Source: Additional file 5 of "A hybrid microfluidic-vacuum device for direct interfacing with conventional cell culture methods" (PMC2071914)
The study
The authors build a silicone (PDMS) device held by vacuum onto cells already growing in an ordinary culture dish. Parallel streams from three inlets make a gradient of a soluble factor across a channel, and the authors test the device with live-cell assays.

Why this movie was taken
It is part of the cell migration test. MDA-MB-231 human metastatic breast cancer cells were plated overnight, kept in serum-free medium for 90 min, then placed under the device in L15 medium with 10% serum. Epidermal growth factor (EGF, 50 ng/ml) was added to the right inlet only, for a 0-50 ng/ml gradient across the channel, at 0.3 µl/min. Single grey transmitted-light view (the paper says phase contrast), with no fluorescent marker. The printed clock runs from 0.00 to 5.55 h over 112 frames, about 3 min per frame (the methods state images every 1 min). No scale bar; the movie's orientation relative to the gradient is not stated.

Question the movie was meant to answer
How do the cells change shape and position over several hours in an EGF gradient, and is there any preferred direction?

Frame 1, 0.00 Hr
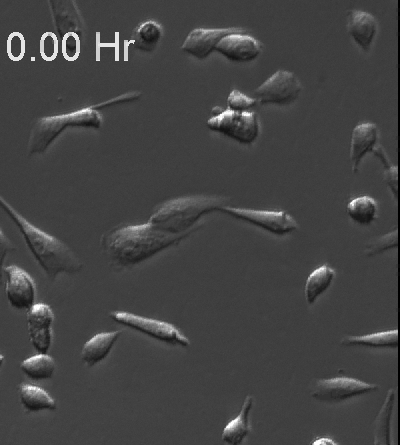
These are MDA-MB-231 cells, a mesenchymal-like breast cancer line that moves mostly as single cells with weak cell-cell adhesion. In such cells, EGF binding its receptor (EGFR) activates PI3K, PLCγ and Rac, which drive actin polymerisation into a lamellipodium at the front. New integrin adhesions give it grip, and myosin contraction pulls the rear free. If more receptors are engaged on one side of a cell, protrusion can be biased up the gradient; EGF can also simply make cells move faster without steering them. The experiment asks which of these happens, although the 10% serum supplies a background stimulus (in collagen gels with 10% serum, EGF did not steer this line [PMC6136702]) and the line's KRAS and BRAF mutations probably support some motility without EGF.

At time zero the cells are sparse, attached and varied in shape. Some are spread thin with broad, faint margins, such as the overlapping pair near the centre; others are thick spindles or teardrops with one tapered end, so many already have a long axis. A few are round and tall, which could mean mitosis, weak adhesion or poor health. Several touch, including a column of four compact bodies, possibly recent relatives; the second, a bright cap on a rough shaft, may be two cells. Their axes point in many directions, so no shared polarity is evident yet, and one frame cannot separate front from tail reliably.

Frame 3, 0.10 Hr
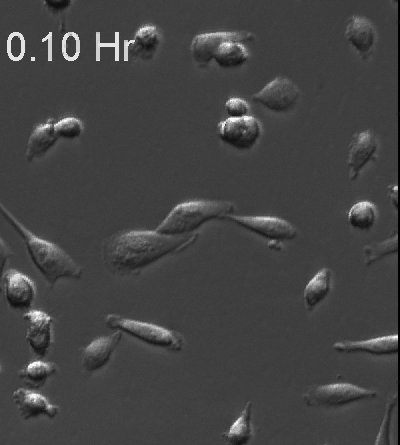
The cells are reorganising their cortex within minutes, before any net migration. By 0.05 h the lower cells of the compact column have traded smooth outlines for small, ragged protrusions on several sides, which persist at 0.10 h. The spindle beside them develops small, widened tips at both ends. These are probably actin-rich ruffles, as growth factor or serum after starvation triggers through PI3K and Rac in many cells, though some knobs could be pressure-driven blebs.

Other cells contract. In the upper-left pair, one cell keeps a long, thin process at 0.05 h, then loses it by 0.10 h and rounds up against its flatter neighbour; the nearby cluster also becomes rounder. Such quick retraction fits myosin pulling on weakened adhesions, perhaps through RhoA activated by serum lipids.

Protrusions at opposite ends or around a cell show activation without a shared direction. Flow or handling at start-up could contribute, so EGF cannot be singled out.

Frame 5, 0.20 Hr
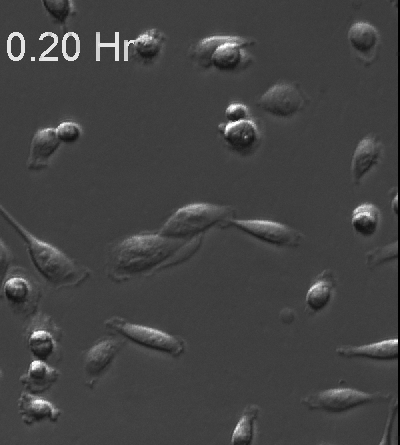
The cells are now turning early surface activity into spreading, pushing thin lamellae over the dish while the thick, probably nucleus-containing body stays compact. In the compact column, the upper two cells go from almost bare round bodies to bodies ringed by broad, faint skirts, mostly within the last 3 min. Such speed fits Rac- and Arp2/3-driven actin assembly, with surface folds probably supplying membrane. These sheets favour lamellipodia over blebs there, although the lowest cell remains knobbly.

Elongated cells protrude more locally. The long-tailed cell's blunt end becomes a smooth, curved lamellipodium opposite its tail, giving it a likely front. The large central cell's thin side process widens into a sheet. The teardrop beside the spindle thins its contact and puts out a small process at its other end.

Some lamellae surround the body, while others point in different directions, so spreading seems to follow each cell's own polarity. Serum or EGF could drive it. The small shift shared by most cells is probably stage drift, not migration.

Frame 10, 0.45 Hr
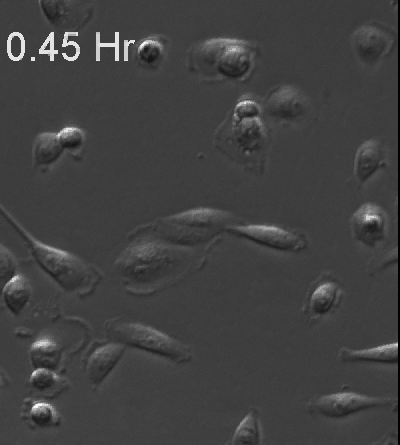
Spreading now spreads to cells that had stayed round, as their thick bodies flatten into broad actin-driven sheets. The tall cell of the upper-central doublet starts slowly, then throws out a large fan from about 0.35 h, and the round cells along the right flatten too. For these, poor health or mitosis now looks unlikely; they were probably viable but weakly spread, with new integrin adhesions now holding their lamellae down.

Other lamellae collapse. In the column, the top cell and the one below extend sheets toward each other until their edges nearly meet around 0.35 h. The top cell then withdraws to a smooth teardrop, while its neighbour keeps expanding sideways. This resembles contact inhibition of locomotion, although ordinary lamellar turnover could explain it.

The teardrop cell switches polarity: its lower process becomes a tapered end and a lamella opens along its opposite side. Fronts still point in different directions, and bodies have barely travelled, so no EGF-directed bias is evident.

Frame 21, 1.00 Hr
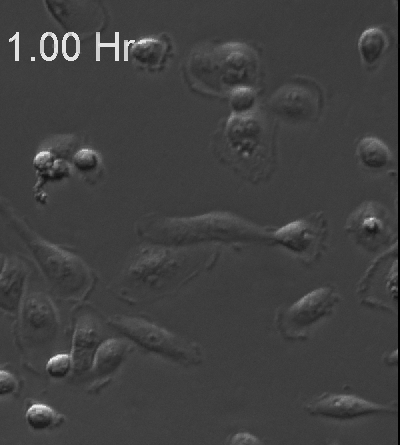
Several cells now couple protrusion to traction, so bodies begin to travel. The upper body left in the compact column opens a large lamella, stretches along it and crosses about one cell width to lie beside the teardrop. A seam across it from about 0.60 h shows that it is probably two stacked cells moving together. A small round neighbour follows, perhaps towed by an adhesion. The spindle touching the central pair fans out at its free end while its body shortens and advances, as if myosin were pulling it forward. Its partner stretches into a long strap.

The teardrop cell that left the column spreads again, so its withdrawal was temporary. The long-tailed cell's tail broadens into a sheet by about 0.75 h while its blunt-end lamella shrinks, then tapers again by 1.00 h as that lamella re-forms. Protrusion therefore shifts between its two ends with little displacement, weakening my front-tail reading. Two flat cells on the right contract and become compact, so spreading is reversible and unsynchronised.

The knobbly mass on the upper-left pair is not a cell blebbing or dying: it arrives at 0.65 h, probably a flow-carried aggregate, and catches there by about 0.85 h while the flat cell stays spread.

The few moving cells take different directions and contacts may guide some, so EGF steering remains unproven.

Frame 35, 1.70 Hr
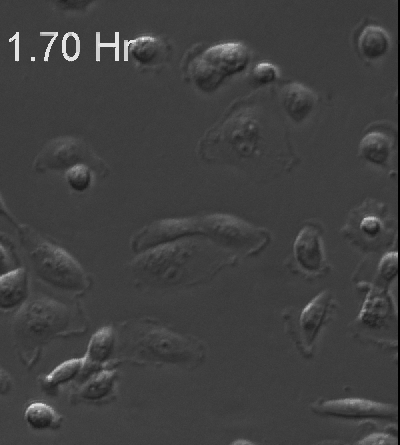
Migrating cells now break contacts and re-polarise, which takes both adhesion release and new protrusion. The central strap and its advancing partner stay joined by a thinning bridge until 1.25 h, then part by 1.30 h. The strap's freed end shortens, as expected if myosin tension had stretched the bridge. It then reopens a lamella there, while the partner elongates across its former axis, so release resets both cells' fronts.

In the lower-left cluster, the small round cell becomes a spindle by 1.25 h while keeping contact with its neighbour. The elongated cell beside them withdraws its tapered contact and flattens. Nearby, a flat cell sends a broad sheet into open space after 1.45 h, probably Rac-driven. Conversely, the flat pair at the top, above the large spread cell, contracts into thick bodies, mostly late.

The aggregate has gone by 1.10 h, leaving the flat cell beneath intact, which supports debris over dying tissue. Fronts still differ between neighbours, so contact and tension explain turning here at least as well as EGF.

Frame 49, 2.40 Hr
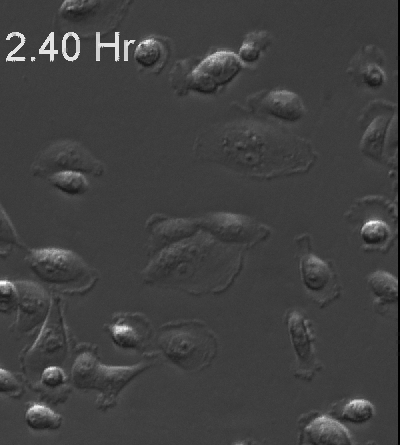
The cells are now scattering, with protrusion on outward sides and myosin tension probably pulling their weak contacts apart. In the lower-left cluster, the left spindle rounds up and separates by about 2.05 h. The upper cell stays on a thin bridge until 2.15 h, comes free by 2.20 h with small ragged protrusions facing away from its old partners, and turns these into a lamella by 2.30 h. The lower two cells stretch a long process toward the flat neighbour. Since they leave in different directions, local contact release explains this better than a shared EGF cue, though EGF could speed it.

The flat cell nearby contracts by 1.80 h, respreads by 2.15 h, then narrows into a wedge by 2.30 h, so adhesion and contraction probably alternate within tens of minutes. The large upper cell withdraws its upward extension and spreads sideways.

The central strap now has two thick bodies with a cleft between them, so my single-cell reading was probably wrong; I saw no mitotic rounding to suggest division. The flat cell beneath advances its lamella away from them.

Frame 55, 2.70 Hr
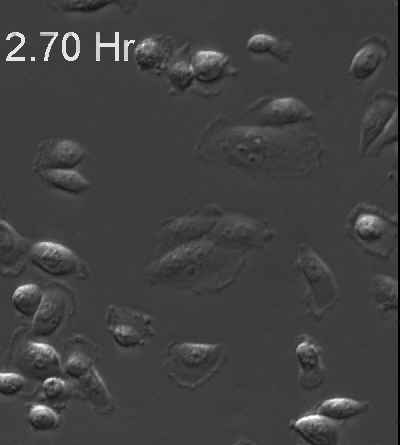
The cells are now releasing stored tension, and the recoil shows that contractility was pulling on their contacts. In the lower-left cluster, the process stretched to the flat neighbour holds until 2.45 h, then lets go by 2.50 h, leaving two compact, touching bodies. Retraction this fast fits myosin and elastic recoil after adhesion failure. The pair respreads within minutes, and the outer body elongates away from its former axis. The freed neighbour gradually changes from a disc to a fan, with a straight, probably contractile edge opposite a curved lamella by 2.70 h.

The wedge cell beside them withdraws its long process by 2.45 h, spreads until about 2.60 h, then thickens again. Scattering is therefore incomplete: these cells keep meeting. In the upper-central group, the small cell breaks away by 2.50 h, while the remaining mass resolves into two bodies.

Contraction is not synchronised: the lower spindle on the right compacts as the cell above it flattens. New fronts still differ, giving no clear sign of EGF steering.

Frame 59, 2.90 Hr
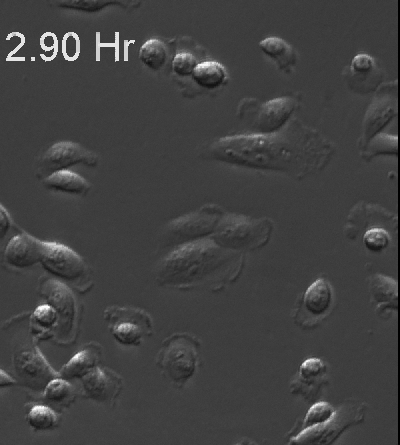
Several cells are now breaking symmetry by pulling in one margin while keeping or extending another, which a cell must do before it can travel. The large upper cell stays spread until about 2.80 h, then within 3 min withdraws one end into a thick taper and keeps a broad lamella at the other. Myosin probably dominates at the new rear while Rac-driven actin supports the sheet. In the middle cell at the right edge, the body rounds up at one side of its own lamella.

This polarity is fragile. The fan-shaped cell's straight edge turns part of the way round the body by 2.80 h, with the lamella turning opposite it, and then fades into a disc by 2.85 h. With little displacement, that contractile edge was not a committed rear. The elongated cell to the right of the central group shortens into an oval by 2.75 h.

In the lower-left cluster, a round cell slides along its flat partner and then sprouts a knobbly process, so contact may guide it. New lamellae still face different ways, giving no visible sign of EGF steering.

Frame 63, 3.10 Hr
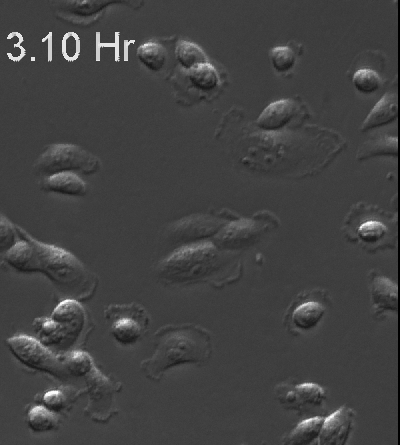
Polarity here remains short-lived, as the cells repeatedly rebalance protrusion against contraction. The large upper cell abandons the taper I read as a rear: by 2.95 h it has respread into a thin sheet on most sides, so 2.90 h caught a passing contraction. The body of the middle right-edge cell likewise returns toward the centre of its lamella. By contrast, the disc-shaped cell near the lower-left cluster rebuilds a flat edge by 2.95 h, now on the side its lamella occupied at 2.70 h. The edge bows inward by 3.10 h as the lamella widens opposite, so this cell has exchanged front and back within about 15 min. Such an arc suggests actomyosin tension between two adhered corners.

In the cluster, the broad flat cell gradually draws in its sheet and becomes a thick spindle by 3.10 h, while a neighbour extends a lamella away from it. The crescent cell shortens and curls around the knobbly round cell; overlap alone cannot show engulfment. These local, opposed responses still give no clear evidence of EGF steering.

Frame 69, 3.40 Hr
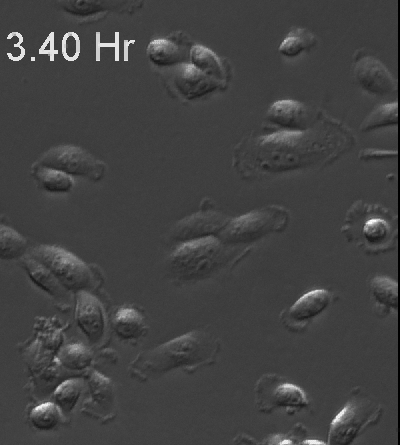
Cells in the lower-left cluster are exchanging partners, as one contact tightens while another releases. The thick spindle curls toward the crescent cell by 3.20 h, trapping the knobbly cell between them. The crescent then pulls free by 3.30 h, becomes a compact oval with its lamella on the open side, and reaches the flat pair above by 3.40 h. It leaves the knobs behind, so engulfment now looks unlikely. The knobs become a grape-like mass over the spindle, whose own body flattens and roughens. These are probably blebs, formed when cortical tension pushes membrane off the cortex, but overlap hides which cell makes them, and early death of one is possible.

The fan-shaped cell loses its concave edge by about 3.30 h and stretches into a strap with ruffles at both ends, so that arc was not a lasting rear either. The large upper cell withdraws its far margin by 3.20 h and thickens against its neighbour. Contacts and local tension still explain these turns without EGF steering.

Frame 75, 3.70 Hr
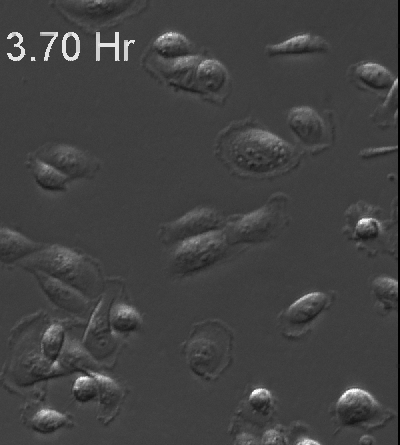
Some cells now complete a migration step, joining protrusion to rear release. The strap-shaped cell narrows one end into a tail by 3.50 h, then pulls it in by 3.55 h, and its body shifts toward the broad ruffled end, as expected if myosin recovered a weakly adhered rear. It then opens a lamella almost all round and loses its polarity by 3.70 h.

The large upper cell and its thick neighbour part in opposite directions. The large cell withdraws the sheet under its neighbour by 3.60 h and respreads as a disc, while the neighbour opens a lamella on its far side. This resembles contact inhibition of locomotion.

In the lower-left cluster, the grape-like knobs disappear by about 3.60 h, leaving a smooth oval body above a broad sheet; reversible blebbing now fits better than death. Elsewhere, a wedge-shaped cell near the lower right rounds up within 3 min and stays tall, probably by contraction, though mitotic entry is possible. Directions remain mixed, without visible EGF bias.

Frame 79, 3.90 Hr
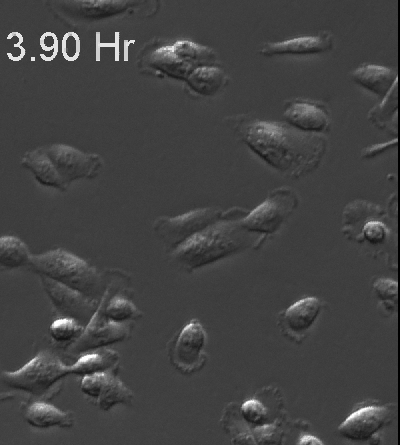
Stored tension is again pulling contacts apart in the lower-left cluster. By 3.80 h the cell in its middle thickens and draws its link to the flat cell into a narrow neck, while the oval body tapers to a tail. By 3.85 h that tail has let go: the oval recoils into a separate round cell, and the broad sheet collapses into a thick body. Withdrawal within 3 min fits myosin contraction after adhesion failure, and the neck still holds at 3.90 h.

The large upper cell extends its lamella on the side toward its neighbour, then pulls in the opposite margin by 3.90 h, leaving a faint trailing process. The two are in contact again, so their parting gives only weak support for contact inhibition.

The tall cell near the lower right elongates by 3.80 h, making mitotic entry unlikely. The disc-shaped cell contracts into an oval, and its lamella travels from one side round the rim to the opposite side between 3.75 and 3.90 h, as if the zone of actin growth itself were moving. New fronts still differ, without visible EGF bias.

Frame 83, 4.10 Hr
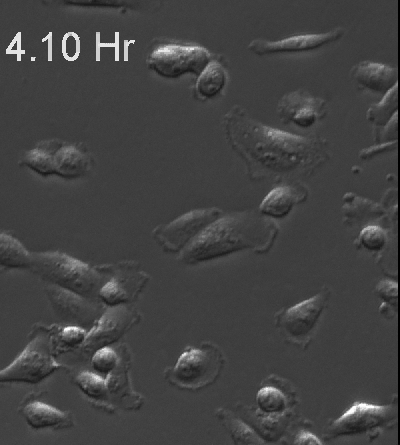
Stretched links are now failing one by one, and the freed cells recoil and then build new protrusions. In the lower-left cluster, the neck thins but holds until 4.05 h, then breaks by 4.10 h. One partner snaps into a round body while the other keeps a pointed remnant and opens a sheet on another side, as expected if myosin had loaded the bridge. Nearby, a long, straight process collapses between 4.00 and 4.05 h, and the small cell beside it shifts away and spreads a broad lamella.

The oval that recoiled earlier sprouts knobs by 4.00 h, then a ragged sheet by 4.10 h. Blebs probably gave way to actin-driven ruffling, which again argues against death.

The right-hand body of the central strap now leaves as a separate, rounded cell beside the large upper cell, so the strap did hold two cells. The elongated cell that lay beneath it fans out into the vacated corner. The large upper cell's faint process becomes a broad lamella, so calling it trailing was wrong. The oval near the centre bottom keeps turning its lamella round the rim in the same sense. Fronts still show no common direction that would indicate EGF steering.

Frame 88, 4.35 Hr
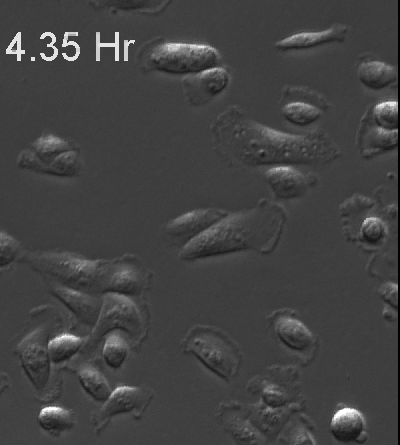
The cells keep coupling one-sided protrusion to rapid release elsewhere. The small cell that left the central strap stretches a tail back onto the elongated central cell by 4.20 h, then loses it by 4.25 h and recoils into an oval against the large upper cell. The elongated cell then reopens a lamella at that corner, as if losing contact favours Rac-driven protrusion there.

In the lower-left cluster, the triangular cell drops its long tail by 4.15 h and spreads at both ends. The ragged cell smooths and flattens, then thickens again by 4.35 h; this further weakens the case for death. Near the bottom centre, the disc-shaped cell's lamella opens nearly all round by 4.20 h, then is lost on one side, leaving a half-moon by 4.35 h with a straight, probably contractile edge opposite a broad lamella. Its body shifts modestly toward that lamella.

At the lower right, an elongated cell rounds up by 4.15 h and stays nearly spherical with small knobs. Mitotic entry is plausible, but contraction or detachment remains possible. Fronts are still mixed, without visible EGF steering.

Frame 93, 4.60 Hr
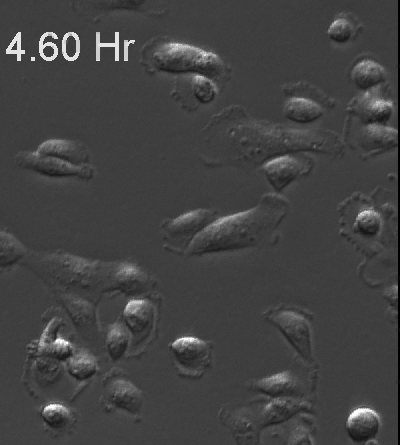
The cells are coupling rear release to movement in a few places, but their polarity still turns quickly. The spindle at the upper right steadily draws in its long tail and becomes a compact body near its ruffled end by 4.55 h, a migration step consistent with myosin retracting a weakly adhered rear. The half-moon cell contracts by 4.45 h, and its lamella then travels on round the rim, reaching the opposite side by 4.55 h. It faced the same way at 3.85 and 4.50 h, so one circuit takes about 40 min. Waves of Rho and Rac activity that travel between front and rear are reported in this line [PMC7380942]; one circling the rim is my guess.

In the lower-left cluster, a broad cell gathers its body to one side while thin sheets stay spread, showing that contraction need not release all adhesions. Two neighbours round up by 4.45 h. Rough knobs and a curved ridge appear over the flat cell within 3 min at 4.50 h and persist; they could be blebs and ruffles or trapped, flow-carried debris.

The lower-right sphere loses most of its knobs and stays round, which strengthens mitotic entry, though no division is visible. Fronts remain mixed, without clear EGF steering.

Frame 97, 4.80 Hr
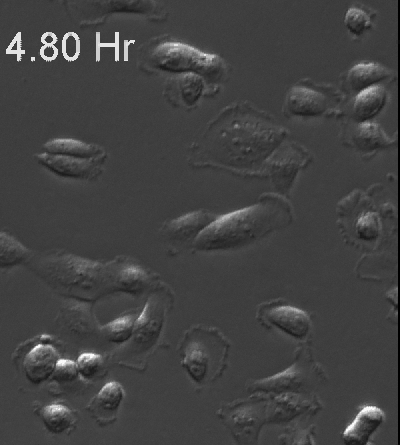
The tall sphere at the lower right is dividing. It stays round until 4.70 h, elongates slightly by 4.75 h and pinches into a dumbbell by 4.80 h, about 40 min after rounding. This fits anaphase spindle elongation followed by an actomyosin ring, placed by RhoA, constricting the equator. The daughters are still joined, and this settles the sphere as mitotic rather than detaching.

Elsewhere, contraction completes rear release. The large upper cell's long extension, which reached toward the upper-right group, thins to a narrow tail by 4.75 h, then vanishes within 3 min as the cell recoils into a broad disc. The small cell touching it spreads at the same time. Near the bottom centre, the teardrop's lamella continues round the rim until it faces away from the lower-left cluster.

In the lower-left cluster, the curved ridge narrows into a bulb-tipped stalk, then disappears as the flat cell rounds up, so it was probably a cell process rather than debris. These releases point different ways, without visible EGF steering.

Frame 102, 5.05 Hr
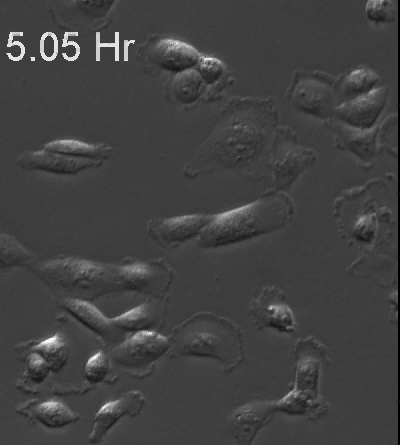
The dividing pair goes out of view before its separation can be followed. The daughters lie end to end and knobbly at 4.85 h, possibly from polar blebbing late in cytokinesis, and only a trace remains at 4.90 h. Weak mitotic adhesion would let flow or their own tumbling shift them, so abscission was not seen.

Elsewhere, one cell polarises steadily. The teardrop near the bottom centre widens its lamella into a broad fan by 4.95 h while its opposite edge bows inward, fitting Rac-driven protrusion opposite an actomyosin arc. Its margin now meets the lower-left cluster.

In that cluster, a thin cell gradually gathers into a thick spindle by 5.00 h, and its neighbour pulls down a long process and thickens by 5.05 h. The chain of three round cells parts by 4.90 h; the middle cell tucks under its neighbour, and a thin, ruffled sheet opens beneath them. Below, a rounded cell elongates behind a ruffled tip.

These fronts still share no direction that would indicate EGF steering.

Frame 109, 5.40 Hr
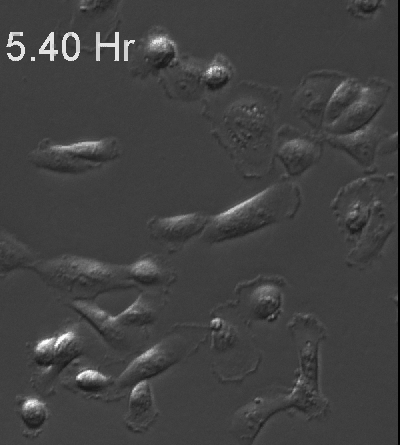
Contact release is again letting cells step and turn. By 5.20 h the fan-shaped cell near the bottom centre stretches a tapered rear toward the lower-left cluster, then loses it by 5.30 h. Its body ends up shifted toward its old lamella, fitting myosin-driven rear release. Its cluster neighbour lengthens into a thick spindle and extends a sheet into the vacated space, re-meeting it by 5.40 h, so this was no lasting repulsion.

The ruffle-tipped cell below pulls in its tail by 5.15 h and rounds up by 5.20 h, while its lamella swings steadily round the rim by more than 90° until 5.35 h. Its front therefore turned without being rebuilt at a new site, as in the circling cell earlier. The cell beside it becomes a sphere and stays round; mitotic entry is possible, but 10–15 min is too short to tell.

The large upper cell abruptly drops its long corner by 5.10 h and respreads on another side. In the upper-central trio, two bodies round up and separate, leaving a flat cell between them. Responses still diverge, without visible EGF steering.

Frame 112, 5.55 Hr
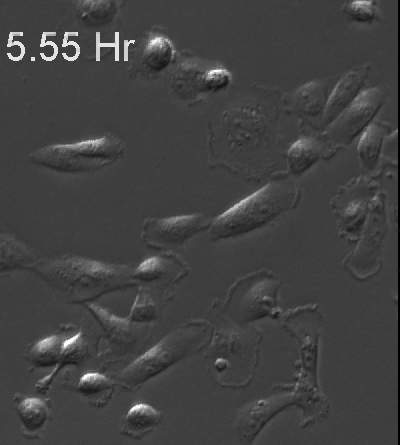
The cells end the movie as they spent it, releasing contacts and rebuilding short-lived fronts. In the upper-right group, the triangular cell loses its link to its neighbours by 5.50 h and recoils into an oval, while the flat cell opposite draws in its lamella; the two spindles between them lengthen and shift slightly past each other. In the lower-left pair, a broad process narrows into a bulb-tipped stalk by 5.50 h, probably as myosin withdraws it around a remaining adhesion.

The round cell near the bottom centre opens a one-sided fan, whereas the cell whose lamella had swung round shortens into a rounded body by 5.45 h and keeps only a narrow skirt. The far lower-left sphere stays round without dividing, leaving mitosis unresolved.

Over the movie, contact and tension explain most visible turns. Of 14 cells I could follow after the early drift, seven end within one rounded-cell diameter of where they started. Five of the six longest moves, 2.5–5 diameters, head at least partly toward the right of the field, so the mean displacement is about one diameter that way. That is a hint of bias at most: the cells are few and touching, the gradient's orientation is unknown, and there is no EGF-free comparison, so EGF steering is neither shown nor excluded.

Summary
In migrating MDA-MB-231 cells, Rac-driven actin probably pushes out lamellae, integrin adhesions give grip and myosin retracts the rear; none of these molecules is imaged here. Small protrusions appear by 0.10 h, then broad sheets spread from compact bodies between about 0.20 and 0.45 h, so many formerly thick cells are flat by 1.70 h. Serum return, EGF or the start of flow could have triggered this. Bodies begin to travel by about 1.00 h. From then on, the cells repeatedly form contacts, stretch them, release and recoil, as when the central bridge parts by 1.30 h and the lower-left neck breaks by 4.10 h. Many fronts turn within tens of minutes, some by a lamella travelling round the cell, so only some cells complete a step with rear release, such as the strap-shaped cell at 3.50-3.70 h. One lower-right cell rounds up by 4.15 h and pinches into a dumbbell by 4.80 h, but leaves view before separation is seen. Reshaping continues to 5.55 h.

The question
The movie answers this partly. It shows clearly that the cells spread, contract, change neighbours and move individually: compare 0.00 h with 1.70 h, then 3.40, 4.35 and 5.55 h. The lower-left cells go from a tidy column to a wide, loose group, partly by entering open space and partly because other cells join from outside the field. The large upper cell repeatedly reshapes but ends almost exactly where it started. A shared shift of about half a cell diameter is mostly over by 0.45 h and is probably stage drift. Of 14 cells followed after that, seven end within one diameter of their start, and five of the six longest moves (2.5-5 diameters) head at least partly toward the right of the field, a mean of about one diameter. This suggests, but does not establish, a preferred direction: the cells are few and touch, two that merged and moved the other way are left out, and their directions taken alone are not significantly aligned. The gradient's orientation is unstated and no EGF-free or uniform-EGF comparison is shown, so neither steering nor EGF-increased speed can be claimed. In collagen gels with 10% serum, EGF did not steer this line, although it did in a serum-free medium [PMC6136702]; the serum here may likewise mask a response.

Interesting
First, lost links are often followed by a new lamella, sometimes at the freed corner (1.30, 4.10 and 4.25 h). Falling tension may permit Rac activity. I am fairly sure of the sequence but unsure of the cause, since lamellae also open without release; cut single bridges by laser while imaging a Rac sensor, with and without myosin inhibition.

Second, a right-edge cell keeps a domed body within a scalloped, nearly all-round lamella for most of the movie, and travels less than one diameter. It may protrude without establishing a contractile rear. It can be followed from frame to frame, so its persistence is clear; image actin, myosin and adhesions, then impose local contraction by optogenetic RhoA activation.

Third, the cell near the bottom centre sends its lamella round its rim from 3.75 to 4.80 h, always in the same sense, about 40 min per circuit, having turned the other way from 2.60 to 2.95 h. The cell below the lower-left cluster swings its lamella similarly at 5.10-5.35 h. Travelling waves of Rho and Rac activity connect front and rear in this line [PMC7380942], and a wave circling a cell without a fixed rear could explain this. The motion is clear, the cause a guess; image Rac and Rho sensors in isolated cells with and without ROCK inhibition, and ask whether an EGF gradient pins the lamella to one side.

